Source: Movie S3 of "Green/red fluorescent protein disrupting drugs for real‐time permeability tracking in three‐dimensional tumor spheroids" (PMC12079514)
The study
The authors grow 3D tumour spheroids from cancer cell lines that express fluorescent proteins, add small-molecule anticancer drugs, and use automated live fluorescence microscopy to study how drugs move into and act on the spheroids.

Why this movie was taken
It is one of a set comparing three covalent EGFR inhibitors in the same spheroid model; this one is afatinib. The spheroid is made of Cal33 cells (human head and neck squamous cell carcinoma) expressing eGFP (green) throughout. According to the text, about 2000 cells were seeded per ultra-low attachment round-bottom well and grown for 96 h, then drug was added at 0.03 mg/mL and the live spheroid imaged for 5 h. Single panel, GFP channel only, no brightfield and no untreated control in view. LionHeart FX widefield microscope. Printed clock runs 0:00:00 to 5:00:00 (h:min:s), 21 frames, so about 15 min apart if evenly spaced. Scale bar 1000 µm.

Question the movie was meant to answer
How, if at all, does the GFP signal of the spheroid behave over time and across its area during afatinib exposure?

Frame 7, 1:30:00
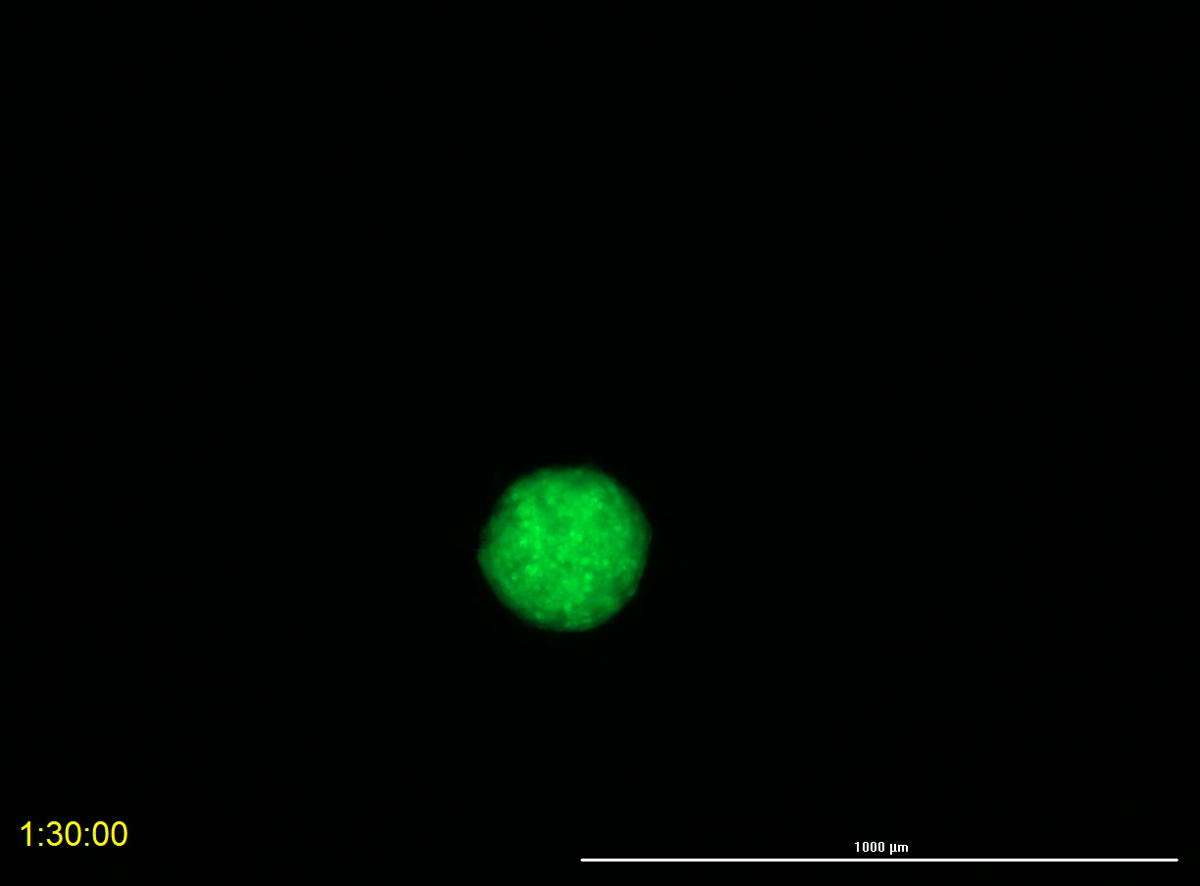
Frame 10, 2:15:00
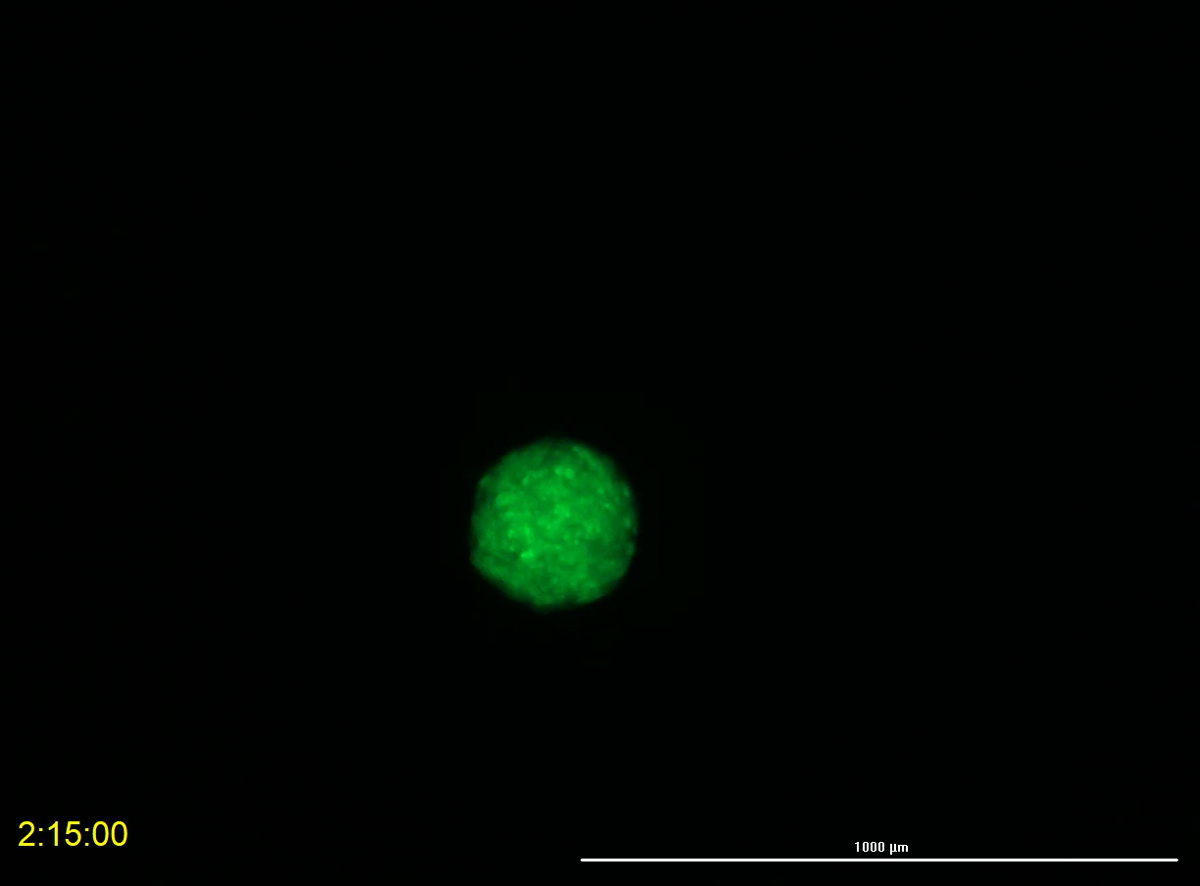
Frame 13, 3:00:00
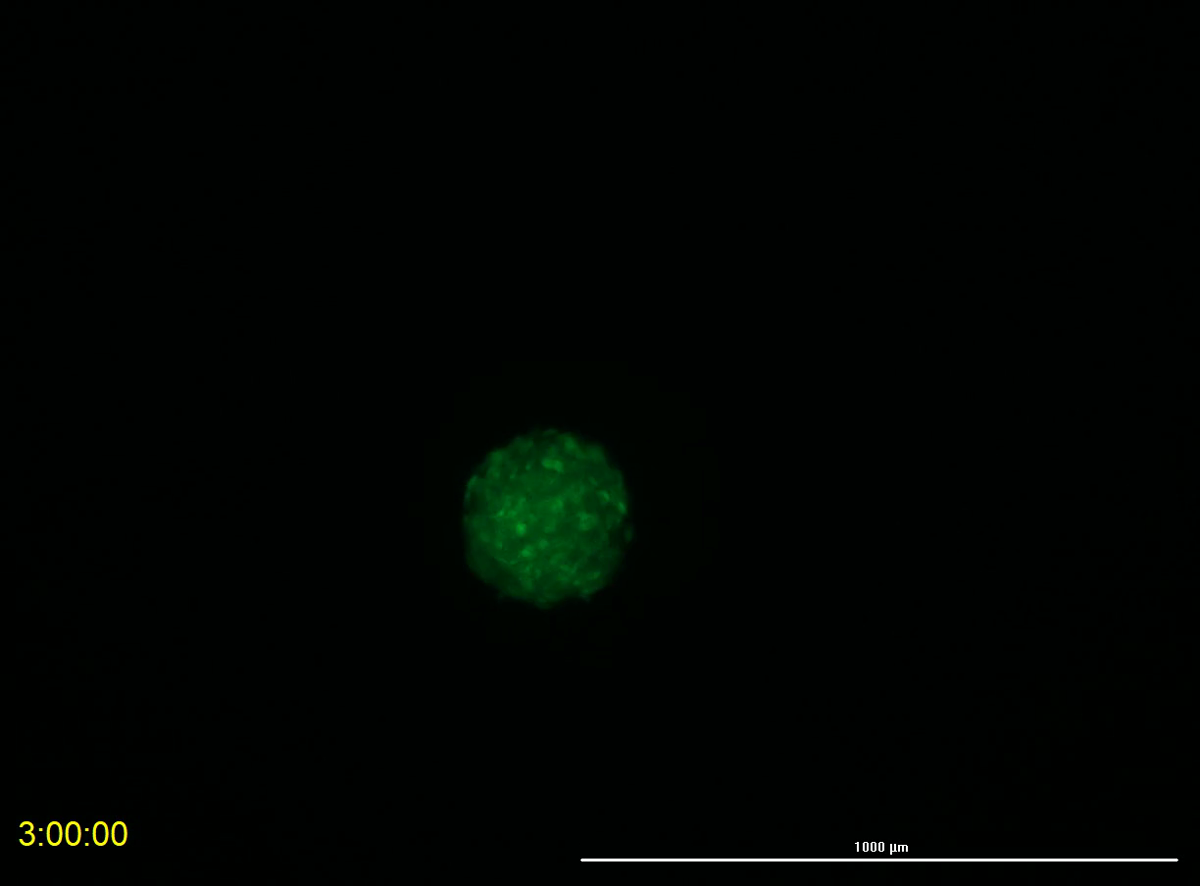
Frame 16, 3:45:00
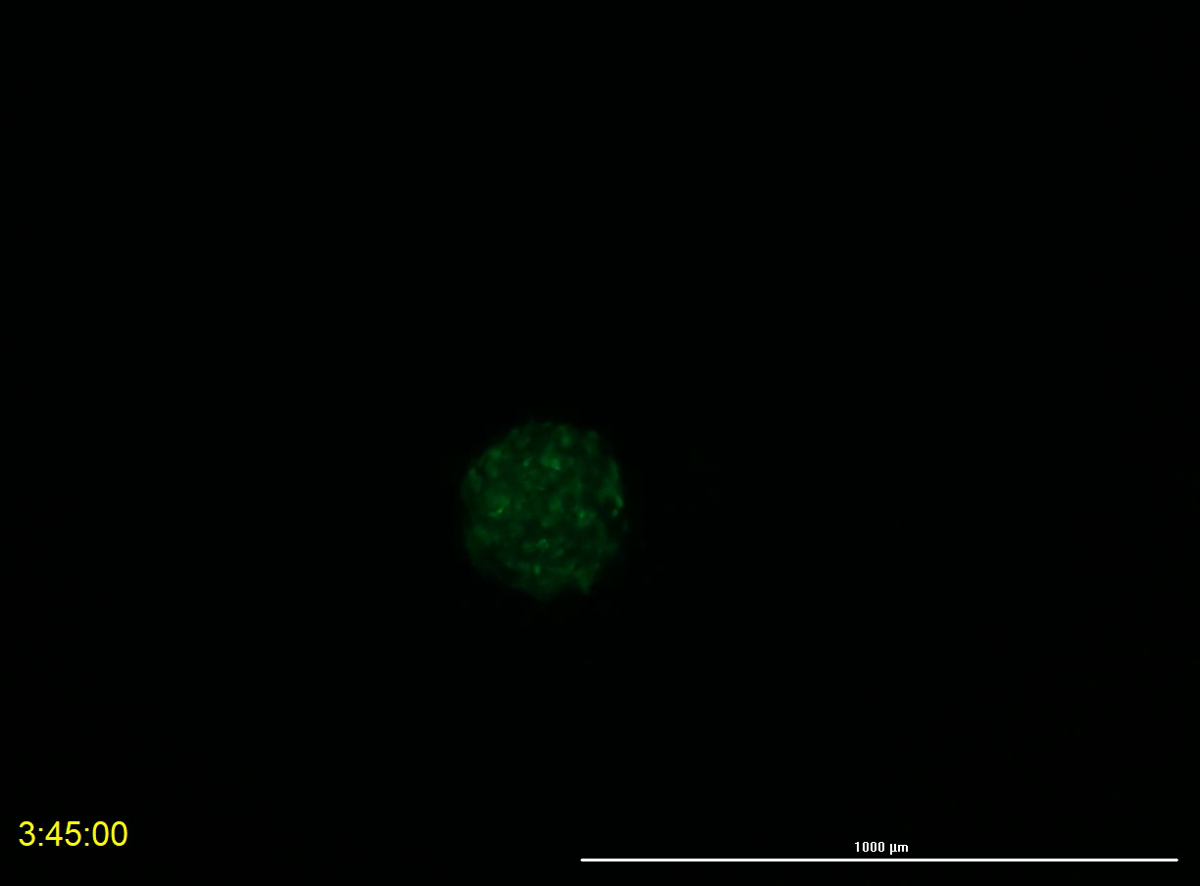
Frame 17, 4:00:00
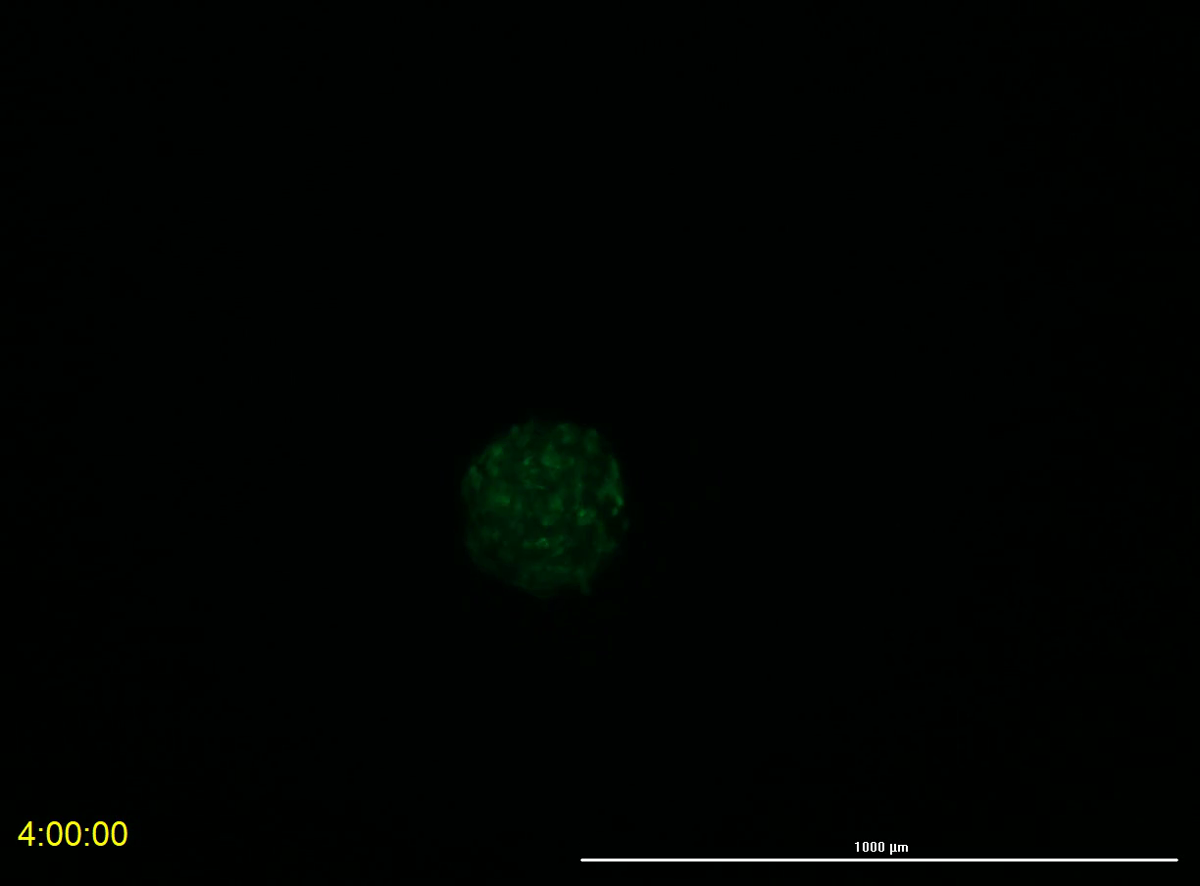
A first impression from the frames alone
Cells keep their eGFP for about 1.5 h, then lose it at an accelerating rate. Seen: about 90% of the signal remains at 1:30. Loss per 15 min step then grows from about 3% through 6% and 9% to 16-23%, leaving about 40% at 3:00 and a tenth at 5:00. Established: halted synthesis acts slowly on eGFP, and constant-dose bleaching would not have such a lag and acceleration. Inference: cells cross a threshold (drug accumulation, energy failure, membrane failure) after a delay. The cause is not measured and no untreated control is shown.

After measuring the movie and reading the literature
Green signal holds, then fades throughout the spheroid
In one tumour spheroid given afatinib, the green fluorescence stays nearly full for about an hour and a half and then fades almost simultaneously from centre to edge, a curve the paper already plots and whose cause (drug damage to the protein, or cells dying and leaking it) is untested.

No test that would establish the cause was run by the authors in these spheroids over time (dye entry, ATP, pH, eGFP in the medium), and the movies cannot supply one. What follows separates what is seen from what is inferred.

Seen. In this one spheroid eGFP is at 93% after 1.5 h; loss per 15 min then climbs from 3% to about 22%, giving 40% at 3 h and roughly 10% at 5 h. The rate stops growing at about 3:15. A smooth sigmoid centred at 2.7 h fits better than constant-rate decay or a sharp lag. Frame 1 is clipped and the black level slips at the end, but neither makes the shape. Centre and edge reach half within 12 min of each other, although the outermost ring loses its first 10% earlier; the same measurement recovers neratinib's inward front, 91 min from edge to centre.

The long hold is not fixed. The one independent afatinib movie, red SK-136, falls earlier and more gently, 85-94% at 1.5 h depending on normalisation, and the paper's 10% serum curve is already near 73% at 100 min. Neratinib and osimertinib lack the hold in 2 of 2 movies.

Inferred. Bleaching is excluded by flat untreated spheroids. Tissue penetration is unlikely to set the delay, since flat Cal33 cultures show an even longer shoulder, ending at about 40% at 5 h, like their viability. More serum delays the fall, suggesting free drug matters. A threshold is plausible, but patches fade gradually, so a switch per cell is not shown. Cytotoxic loss and covalent damage to eGFP remain close rivals, and Figures 2b and 2d disagree about afatinib at 2 h.

A faint halo spreads at 2:15-3:15, during fastest loss, and collapses by 3:30, as leaking eGFP might. But it is one or two grey levels with codec blocks, and follows loss clearly better than brightness in only 1 of 3 movies; osimertinib goes the other way. It is a weak lead.

The paper already contains the result. Figure 4a-c plots the afatinib curve with controls, radial profiles and serum levels; Figures 1 and 2 show flat cultures. The authors call it slow penetration and name cytotoxicity and integrity loss as an alternative. GFP loss through damaged membranes is known elsewhere. Figures 5-8 were not opened. Whether afatinib's signal reports drug arrival or cell death stays open; eGFP in the medium and propidium iodide in the same wells would decide.

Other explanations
A. In-cell covalent modification of eGFP by accumulating drug (the authors' first hypothesis; about 33%). For: reversible gefitinib and erlotinib do not do it, and rising intracellular drug would also accelerate loss. Against: rociletinib, also an acrylamide, is weak. Needed test: purified eGFP plus drug; not among the passages read.
B. Acidification of the cytosol during energy failure or lysosomal drug accumulation, reversibly dimming eGFP (about 10%). eGFP is pH sensitive (established); nothing here tests it.
C. Slow diffusion through the spheroid as main cause of the lag (about 5%). For: the outermost ring loses its first 10% 45-60 min before the rest. Against: near-simultaneous half-times, and a longer shoulder in flat culture. Widefield projection blunts depth but still resolved neratinib's front.
D. Photobleaching, focus or display scaling (under 3%). Untreated control flat; texture contrast rises (0.05 to 0.25); area stable.
E. For the halo: scatter, well reflection, focus or codec blocks (about 75%). A weak halo on the same side exists in frames 1-5, the signal is 1-2 grey levels with block edges, and it switches on and off abruptly like a codec threshold. Only 1 of 3 movies has it following loss rate clearly better than brightness (afatinib rho 0.70 against 0.37); neratinib is a tie (0.84, 0.81) and osimertinib goes the other way (0.76, 0.96).

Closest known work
Nearest: PMC12079514 (source, opened): same experiment and same curve with controls; differs only in reading the slow phase as penetration.
PMC6100089 (opened): eGFP loss in A549 cells belongs to membrane-damaged cells while apoptotic cells keep GFP; names leakage through the perforated membrane as main reason. Flat cells, other toxicants, endpoints only.
PMC4234664 (opened): gastric cancer cells lose GFP after necrotic rupture, 'extruded from the cell'; photoimmunotherapy, read at one day.
PMC9989825 (abstract only): cationic amphiphilic drugs cause lysosomal proton efflux and cytosolic acidification; rival B only; afatinib not shown.
Left as new: only the measurement that this one spheroid's half-times differ by 12 min from centre to edge (4b implies it), and an unproven halo.

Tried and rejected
A check segmentation used a wrong crop and is discarded. S8 values in a check were mis-centred and replaced by a check. All-or-none loss in small patches was looked for and not shown. An inward front was looked for in afatinib: not found at half-loss, only a small early edge loss, while the same measure found neratinib's front. Halo as a general sign of leakage: 1 of 3 movies, so not claimed. Brightfield in S4 was confounded by the green overlay and autoscaling (core red value 43 to 4 between frames 1 and 2). Movie S2 was opened but not analysed.

